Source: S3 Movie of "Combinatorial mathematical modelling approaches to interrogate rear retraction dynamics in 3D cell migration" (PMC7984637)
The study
The authors build Boolean, differential-equation and stochastic models of the signalling that pulls in the rear of a migrating cell, and test some model predictions by filming A2780 human ovarian cancer cells in 3D cell-derived matrix (CDM).

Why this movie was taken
One protein group in the models is the diaphanous-related formins (DRFs), actin organisers acting downstream of RhoA. To test predictions about lowering DRF activity, cells in CDM were given the formin inhibitor SMIFH2, or DMSO as vehicle control, 30 min before imaging. Four panels, labelled in the frames: DMSO (top left), 5 µM (top right), 12.5 µM (bottom left) and 50 µM SMIFH2 (bottom right). Transmitted-light widefield images, 20x objective, with no fluorescent marker. Cells were seeded sparsely. One frame every 10 min; the printed clock (bottom right) runs from 0 to 590 min. No scale bar is visible in the first and last frames.

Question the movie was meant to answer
Does formin inhibition change how A2780 cells move and what shape they take in 3D matrix, and does any effect depend on dose?

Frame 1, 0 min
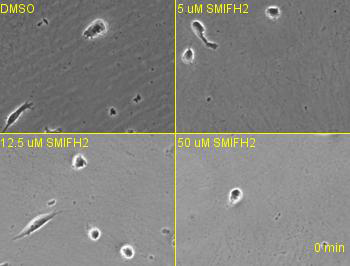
A2780 ovarian cancer cells are sitting in a fibrous matrix laid down by other cells, which they normally cross by extending a protrusion in front, gripping fibres through integrins and pulling the rear in behind. In the authors' scheme, RhoA drives that rear retraction partly through diaphanous-related formins, which nucleate and elongate unbranched actin filaments; known partner routes, such as ROCK, activate the myosin that pulls on actin. SMIFH2 blocks the formin FH2 domain, so the experiment asks whether losing this actin supply alters shape and movement. It is not perfectly selective: other work reports that it also inhibits some myosins.

The cells have already had 30 min of treatment, so this is not an untreated baseline. Both shapes occur from DMSO to 12.5 µM: a spindle cell in DMSO lies roughly along the faint oblique matrix texture, the 5 µM panel has a cell with a thick body and a narrow extension ending in a broadened tip, and a 12.5 µM cell tapers at both ends. Their neighbours are compact with bright halos, as expected of thick, poorly spread cells. The one clear cell at 50 µM is also compact, but rounded cells at lower doses mean this cannot yet be credited to the drug. Direction and speed await later frames.

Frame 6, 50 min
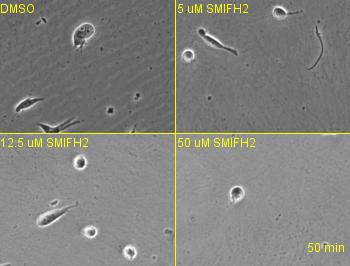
Rear retraction still works at 12.5 µM over this interval. There the spindle cell draws in its long tail between about 10 and 30 min, leaving a blunt rear. Its opposite tip gains essentially nothing meanwhile and lengthens only at 40–50 min, so here release of the rear precedes the new extension. In the DMSO spindle cell, too, the rear comes in largely between 10 and 20 min while the front gains less, so it shortens. Such quick rears probably mean that adhesions held until contractile actomyosin overcame them. Either formin block is partial at this dose, or other RhoA outputs suffice.

At 5 µM, the cell with the thick body shifts its bulk into the extension and lengthens its front, while its back narrows to a small knob and advances a little under half as far. Another rounded cell sends out a thin process by 50 min. A slender, probably cellular strand enters and shifts so fast that passive drift is possible.

The 50 µM cell stays compact, extends no lasting protrusion and barely moves, but so do rounded cells at 12.5 µM, so a dose effect remains unproven.

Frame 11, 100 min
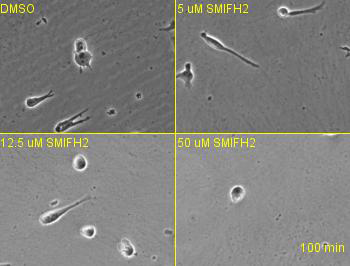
The protruding half of migration now runs without its rear half in the elongated cells at 5 and 12.5 µM, while DMSO cells complete both. The DMSO spindle cell advances with its rear keeping pace, and its two-pronged neighbour brings its body up behind its protrusions. In contrast, the 5 µM cell lengthens its front steadily while its back moves only slightly; its neighbour likewise lengthens and thickens its process ahead of a nearly stationary rounded body. The 12.5 µM spindle also stretches. This could reflect weakened formin-dependent retraction, but its earlier retraction means it may simply be between pulls.

Rounded cells can still spread at 5 µM: one sends out processes from 70 min and moves most of its bulk into them by 100 min. A large DMSO cell does something similar through a narrow waist, although a second, overlapping cell is possible. One 12.5 µM cell becomes irregular; the 50 µM cell stays compact.

The slender strand sweeps out of view within 20 min, favouring passive drift or swimming debris over crawling.

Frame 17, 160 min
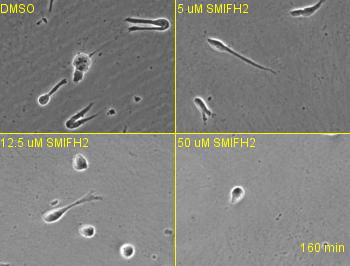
Rear retraction clearly still operates at 5 µM, which weakens my earlier idea that this dose had uncoupled it from protrusion. The branched cell there extends a new front until about 130 min. It then lets go of its trailing arm, shortens into a compact body by 150 min and forks its front. Its neighbour draws its round rear into the thickened process more gradually. Residual formin activity or ROCK-driven myosin probably suffices, but the longest cell still gains about twice as much at its front as at its back.

DMSO cells keep travelling: one enters with two parallel prongs and brings its body up behind them. The large cell absorbs its upper lobe by 120 min, favouring a single cell with that lobe as its rear. It then thickens a process on the side toward which its bulk had been moving, so it keeps its polarity as it nears the spindle. Only at 160 min does a fine process appear at its back.

At 12.5 µM the spindle splits its tip while its rear creeps, and the irregular cell passes through a two-lobed shape before rounding up. The 50 µM cell becomes teardrop-shaped without moving on, so it can deform but does not migrate.

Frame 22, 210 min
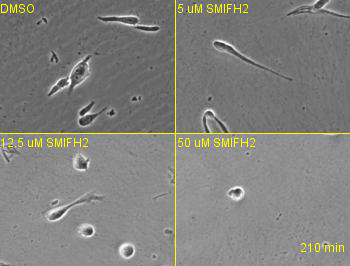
Control cells keep coupling protrusion to rear retraction, and contact now probably shapes their movement. The DMSO spindle's tip reaches the large neighbour by 170 min and then gains little, while its round rear thins and pulls in by 210 min, so retraction can continue when the front is blocked. The large cell stretches from a round body into a spindle by 190 min, then partly withdraws its new process.

Both two-pronged DMSO cells come apart into pieces with distinct boundaries. My earlier single-cell reading is doubtful: they may have been closely paired cells, though fragmentation is possible without a nuclear marker.

At 5 µM, the forked cell moves with its rear following, whereas the longest cell still extends faster than its rear advances. The abrupt branching at the panel's upper edge is probably a drifting strand, like one crossing DMSO.

The 12.5 µM spindle nearly stalls. At 50 µM the cell loses its teardrop point and bulges locally, so its cortex remains active without productive migration.

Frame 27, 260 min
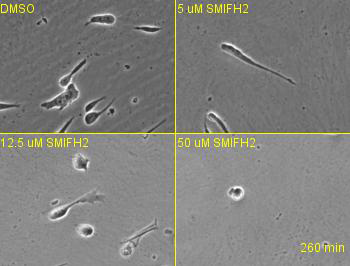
DMSO cells slip past one another and resume the headings they had before contact, so the contact I thought was blocking the spindle's front only delayed it. The large cell pulls in the process it had raised away from the spindle and pushes a forked, spreading one alongside its neighbour from 220 min, then moves its bulk into it between 240 and 260 min. The spindle rounds up by 240 min and sends a slender process past the large cell, as it was heading before, so the two nearly swap sides. Such fast reshaping probably needs new actin assembly at one end and contraction at the other. The separated pieces of both former pairs keep coherent shapes, and three visibly advance, favouring distinct cells over fragments.

At 5 µM the longest cell's rear now gains about twice as much as its tip, weakening the case for a lasting retraction defect. At 12.5 µM the spindle remains nearly stalled. A rounded cell abruptly loses its bright halo and shrinks between 230 and 240 min, just as a probably drifting strand arrives against it. Lysis or death is likely, though the strand partly overlaps it. The 50 µM cell still bulges in place.

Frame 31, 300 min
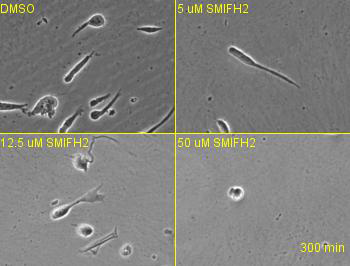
DMSO cells keep both halves of migration running. After contact ends, the spindle cell pushes its process out, mostly by 280 min, then empties its bulbous rear forward into an even rod. The large cell travels on in the opposite direction, drawing in its forked process and building a broad, ragged front with a smooth rounded rear behind it; by 300 min that front reaches an incoming cell. Because each keeps its pre-contact heading, they look like cells passing, with no lasting contact-induced repolarisation. The upper cell likewise extends a new process while its body rounds and pulls in.

At 5 µM the longest cell's rear gains more than its tip, so it shortens, further evidence that retraction is slow or episodic rather than lost. The 12.5 µM spindle widens its front slightly while its rear creeps. The compact cell above it grows a thin process from about 270 min without moving, so it can still protrude; another strand brushes it at 300 min.

The first strand glides on from the shrunken 12.5 µM cell, which stays small, granular and still. Overlap therefore did not cause that appearance, and the cell has probably died. The 50 µM cell scarcely changes.

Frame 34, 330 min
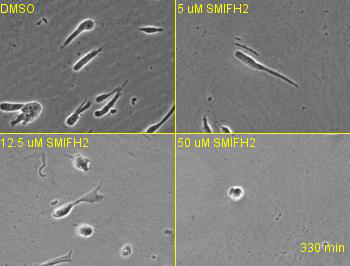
DMSO cells still couple protrusion to retraction, and the large cell responds to contact by turning its front rather than stopping. It redirects its ragged processes beside the incoming cell and brings its rounded rear along, while the neighbour's tip stays pressed against it. This fits local suppression of protrusion at the contact, though obstruction alone could do it. The upper cell lengthens its process and empties its round body forward. The spindle cell's rear creeps in, tapers by 320 min, then retracts to a blunt end by 330 min, probably as a last adhesion gives way under contractile tension. A lower cell forks its front as its rear follows.

At 5 µM the longest cell's tip has stalled while its rear keeps advancing, so retraction persists and extension now limits travel. A neighbouring process emerges at the panel edge. The 12.5 µM spindle hardly moves, and the strands glide away from its neighbours, consistent with drift. The 50 µM cell is unchanged, but so is the shrunken 12.5 µM cell, so stillness alone cannot tell migratory arrest from death.

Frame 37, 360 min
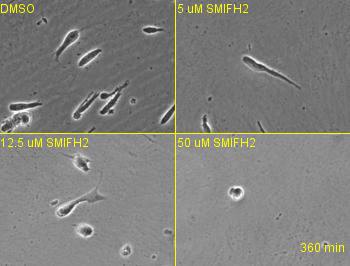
DMSO cells keep completing the migration cycle, and several are now in its rear-retraction phase. The upper cell still has a round body at 340 min, empties it forward by 350 min and leaves a thin trailing thread, probably a retraction fibre at a last adhesion. Contraction can also outrun extension: the spindle withdraws its fine tip by 340 min while its rear comes in, so it shortens. The lower forked cell advances with both ends in step. The incoming cell slides past the large one, which pulls in its rounded rear and moves away, so their contact delayed neither for long; obstruction or local suppression of protrusion remain possible.

At 5 µM the longest cell's rear again gains more than its tip, showing that contraction and release persist at this dose. The 12.5 µM spindle draws its broad front into two slender prongs, the upper one lengthening, while its rear creeps: protrusion is active but little travel results. The 50 µM cell is unchanged.

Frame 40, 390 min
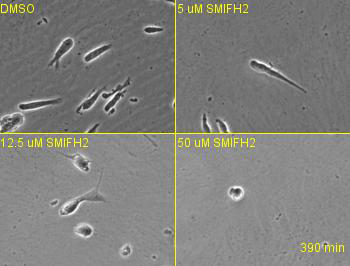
DMSO cells still complete the migration cycle, but front and rear need not move equally within it. The lower-left cell lengthens as its front gains about twice as much as its advancing rear, so protrusion temporarily outpaces retraction without drug. Lengthening alone is therefore no sign of formin inhibition. The upper cell advances its rounded rear away from the faint trailing thread while splitting its front into two distinct prongs by 390 min, probably testing alternative matrix routes. The lower forked cell changes its round rear into a taper and moves its bulk forward between its former parallel edges.

At 5 µM, the longest cell's rear gains slightly more than its tip, so traction and adhesion release remain roughly matched. A cell process enters by 380 min just where the forked cell's rear left the field about 30 min before, so this may be the same cell reversing. The 12.5 µM spindle creeps its rear forward while its broad, two-pronged front gains little, suggesting contraction without effective forward extension. The cell above it lengthens its thin process while its body stays put, a similar split between protrusion and travel. The 50 µM cell remains compact and stationary, still only one cell.

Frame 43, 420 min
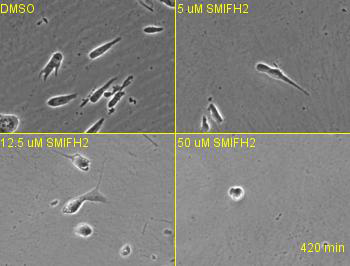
DMSO cells now retract where they previously extended. The lower-left cell, which had lengthened, brings its rear forward steadily while its tip gains about half as much, so it shortens and thickens. The spindle beside the upper cell does the reverse, sending out a slender tip faster than its rear follows. Neighbours are thus at different phases of the same protrude-and-pull cycle. The upper cell broadens one prong by 410 min and forks it by 420 min. Its body slides past the shorter prong, which persists as a side branch, probably still held by adhesions.

At 5 µM, one cell enters almost entirely in 30 min, its rear following a briefly forked front, at a speed comparable to the faster DMSO cells. This is the clearest evidence yet that this dose permits productive migration. The longest cell's rear gains roughly twice as much as its tip as a waist forms behind its thickened middle, suggesting its contents are moving forward.

The 12.5 µM spindle only creeps, and the 50 µM cell is unchanged.

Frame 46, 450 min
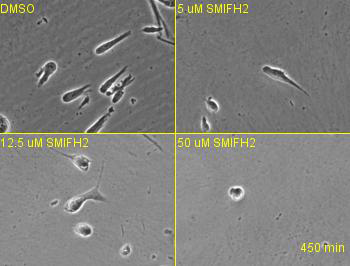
DMSO cells keep moving while tidying up competing extensions. The upper cell reabsorbs the short side branch I thought was held by adhesions by 430 min, then carries its rounded rear forward; one of its remaining prongs advances while the other falls behind as a stub, as if one route wins. The lower-left cell now moves both ends nearly in step, ending its shortening phase. The cell ahead of it advances and separates by 440 min from a small dark piece that stays behind, either torn-off tail or a separate small cell.

At 5 µM, the recently arrived cell pulls in its rear sharply between 420 and 430 min, probably on adhesion release, then stays compact and barely advances. The longest cell draws its rear lobe into the middle, erasing the waist while its tip stalls, which supports forward movement of contents. Contraction therefore persists in both, while renewed extension lags.

The 12.5 µM spindle's rear creeps slightly; the 50 µM cell is unchanged.

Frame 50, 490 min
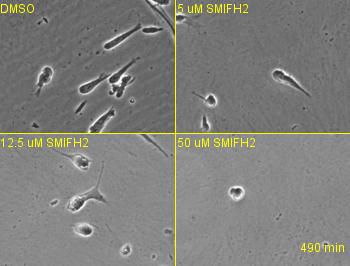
DMSO cells migrate with front and rear coupled, and several now line up along neighbours' paths. The lower-left cell moves fastest, carrying both ends forward until its fine tip reaches the rear of the cell ahead between 480 and 490 min, while that cell keeps advancing past two ragged, tangled neighbours. The two-pronged upper-left cell absorbs its lagging stub and lengthens the other prong as its round rear follows, supporting the idea that one route wins. The cell at the lower edge stalls its front against a small dark body while its bulk follows, so obstruction may explain the pause. Another small dark body first extends a thin point, then draws into a rod by 490 min, so it is probably contractile, either a small cell or a motile fragment.

At 5 µM, the longest cell's tip remains stalled while its rear pulls in and rounds, so retraction outlasts extension. The compact cell regains protrusion, growing a thin process steadily with little body travel; the lag I noted was therefore a pause.

The 12.5 µM spindle's rear creeps slightly, its prongs largely held. The 50 µM cell is unchanged.

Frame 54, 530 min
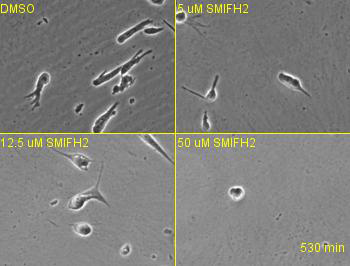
DMSO cells keep protrusion and rear retraction coupled even in single file. The leader splits its tip into two prongs while its round rear tapers and pulls in; the follower stays pressed against it, and neither stops. The follower's body slides past its own side branch, which lengthens until about 510 min and is then partly absorbed near the rear, another sign that competing routes are resolved. The upper-left cell forks its front again and moves its bulk into the neck, while its round rear gains little. The lower-edge cell resumes tip advance, so its stall was a pause.

At 5 µM, the compact cell lengthens its process and grows a second one from 510 min, yet its body barely travels, perhaps because the two ends pull in different directions. The longest cell's tip stays stalled as its rear comes in.

At 12.5 µM, a thickening cell process pushes steadily in from the panel edge, so substantial extension remains possible there; the spindle only sharpens its lower prong. The 50 µM cell is unchanged.

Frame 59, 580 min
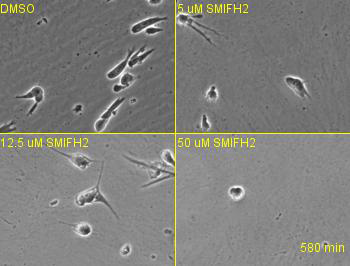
DMSO cells keep pulling in rears even when their fronts are obstructed or undecided. The follower slips beside the leader, its front passing the leader's rear by 570 min; the leader's rear comes in while its tip stalls and draws back slightly, so it shortens. The left-hand forked cell drops its round rear between two spreading prongs, leaving its body at the junction, probably with competing tractions unresolved.

At 5 µM, the compact cell withdraws its left process by 550 min, lengthens the other briefly, then collapses that too by 580 min. Contraction and adhesion release are therefore strong, but yield no travel. The longest cell again shortens from behind, while the cell near the upper edge lengthens thin processes.

At 12.5 µM, the incoming "process" was a whole migrating cell: its blunt rear follows smoothly across the corner. The spindle also revives, lengthening its lower prong as its rear advances, so its stall was not permanent. Branched strands appearing abruptly are probably drifting. The 50 µM cell is unchanged.

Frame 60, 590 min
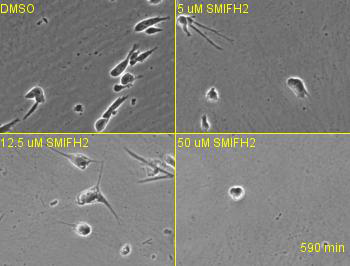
DMSO cells resolve competing fronts as the movie ends. The left-hand forked cell, whose standoff I noted, sharply withdraws its left prong and lengthens the lower one, so one end wins within 10 min, probably as the losing adhesions release under contraction. The leader likewise pulls in its upper prong while its lower tip regains ground, and the follower advances both ends beside it. A rounded neighbour pushes out a thin process.

At 5 µM, the cell near the upper edge rapidly lengthens two thin processes and shows a short third one, with little body travel. The longest cell's rear comes in against a stalled tip. The 12.5 µM spindle lengthens its lower prong as its rear creeps, and the stationary cell above it extends a fine process to the tip of the spindle's upper prong. The 50 µM cell stays compact.

Overall, 5 and 12.5 µM permit both protrusion and retraction, though productive coupling looks less frequent than in DMSO. Arrest at 50 µM fits dose dependence, but one cell, possible toxicity and SMIFH2's reported myosin effects leave it unproven.

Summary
A2780 cells cross the matrix by extending a protrusion, gripping fibres and contracting to pull in the rear. In these cells, other work finds that RhoA acts through ROCK1 and PKN2 to organise rear actin and contraction [PMC6863396]; the authors' models add the formins SMIFH2 blocks. DMSO cells repeat this cycle throughout. They empty rounded rears forward (350 min), slip past neighbours, and withdraw losing prongs (430 and 590 min).

At 12.5 µM, a spindle cell retracts its tail at 10–30 min, then slows sharply; its rear creeps in while its front widens and forks. Of its compact neighbours, one grows a long thin process from about 270 min without moving, and one abruptly shrinks at 230–240 min and never changes again. At 5 µM, the longest cell stretches until about 240 min, then its rear, which never stopped, catches up with a slow, finally stalled tip, leaving a compact body by 590 min. Another 5 µM cell pulls in its rear at 420–430 min. Retraction therefore persists at both doses, probably through residual formin activity or ROCK-driven myosin: half-inhibition of mDia1 in vitro needs about 15 µM [PMC8121067].

The only clear 50 µM cell deforms and bulges until about 260 min, then hardly changes.

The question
The movie answers partly. Net body speed falls with dose in the cells that can be followed: about two-thirds of the DMSO spindle's for the longest 5 µM cell, two-fifths for the 12.5 µM spindle, and almost nil at 50 µM. Some cells at 5 and 12.5 µM carry long, thin processes on a nearly stationary body (530 and 590 min), whereas DMSO cells, here and in the study's S2 movie, are mostly blunt rods or short forks that advance. Exceptions matter: a 5 µM cell enters quickly at 390–420 min, a 12.5 µM cell crosses a corner by 580 min, and a rounded, stationary cell also occurs in DMSO in S2.

Treatment preceded filming, each dose has one field with few cells, 50 µM rests on one, and SMIFH2 also inhibits myosins [PMC8121067]. The movie cannot establish a dose curve or formin specificity.

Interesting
1. The 12.5 µM spindle keeps two prongs from 360 to 590 min, while several DMSO cells resolve forks within tens of minutes. Contractility may be needed to choose a route. I am moderately sure of the contrast, unsure of the cause. Measure prong lifetimes with formin knockdown, and separately with myosin inhibition, alongside adhesion and actin reporters.

2. The longest 5 µM cell loses about two-thirds of its length between 240 and 590 min, its rear outrunning its tip while its body keeps travelling. Protrusion may therefore be more sensitive than retraction to this dose, the reverse of a simple rear-retraction defect. The shortening is clear, but a drug cause is uncertain because DMSO cells also shorten transiently. Track both ends in many cells, then wash out the drug.

3. The 12.5 µM cell that loses its halo at 230–240 min has probably died, and the 50 µM cell is almost unchanged after 260 min. SMIFH2 is reported to be toxic to some cells above 25 µM, with large blebs by 6 h at 30 µM [PMC10218792], so toxicity could mimic migratory arrest. One death need not be due to drug; test with viability and caspase reporters, plus washout.

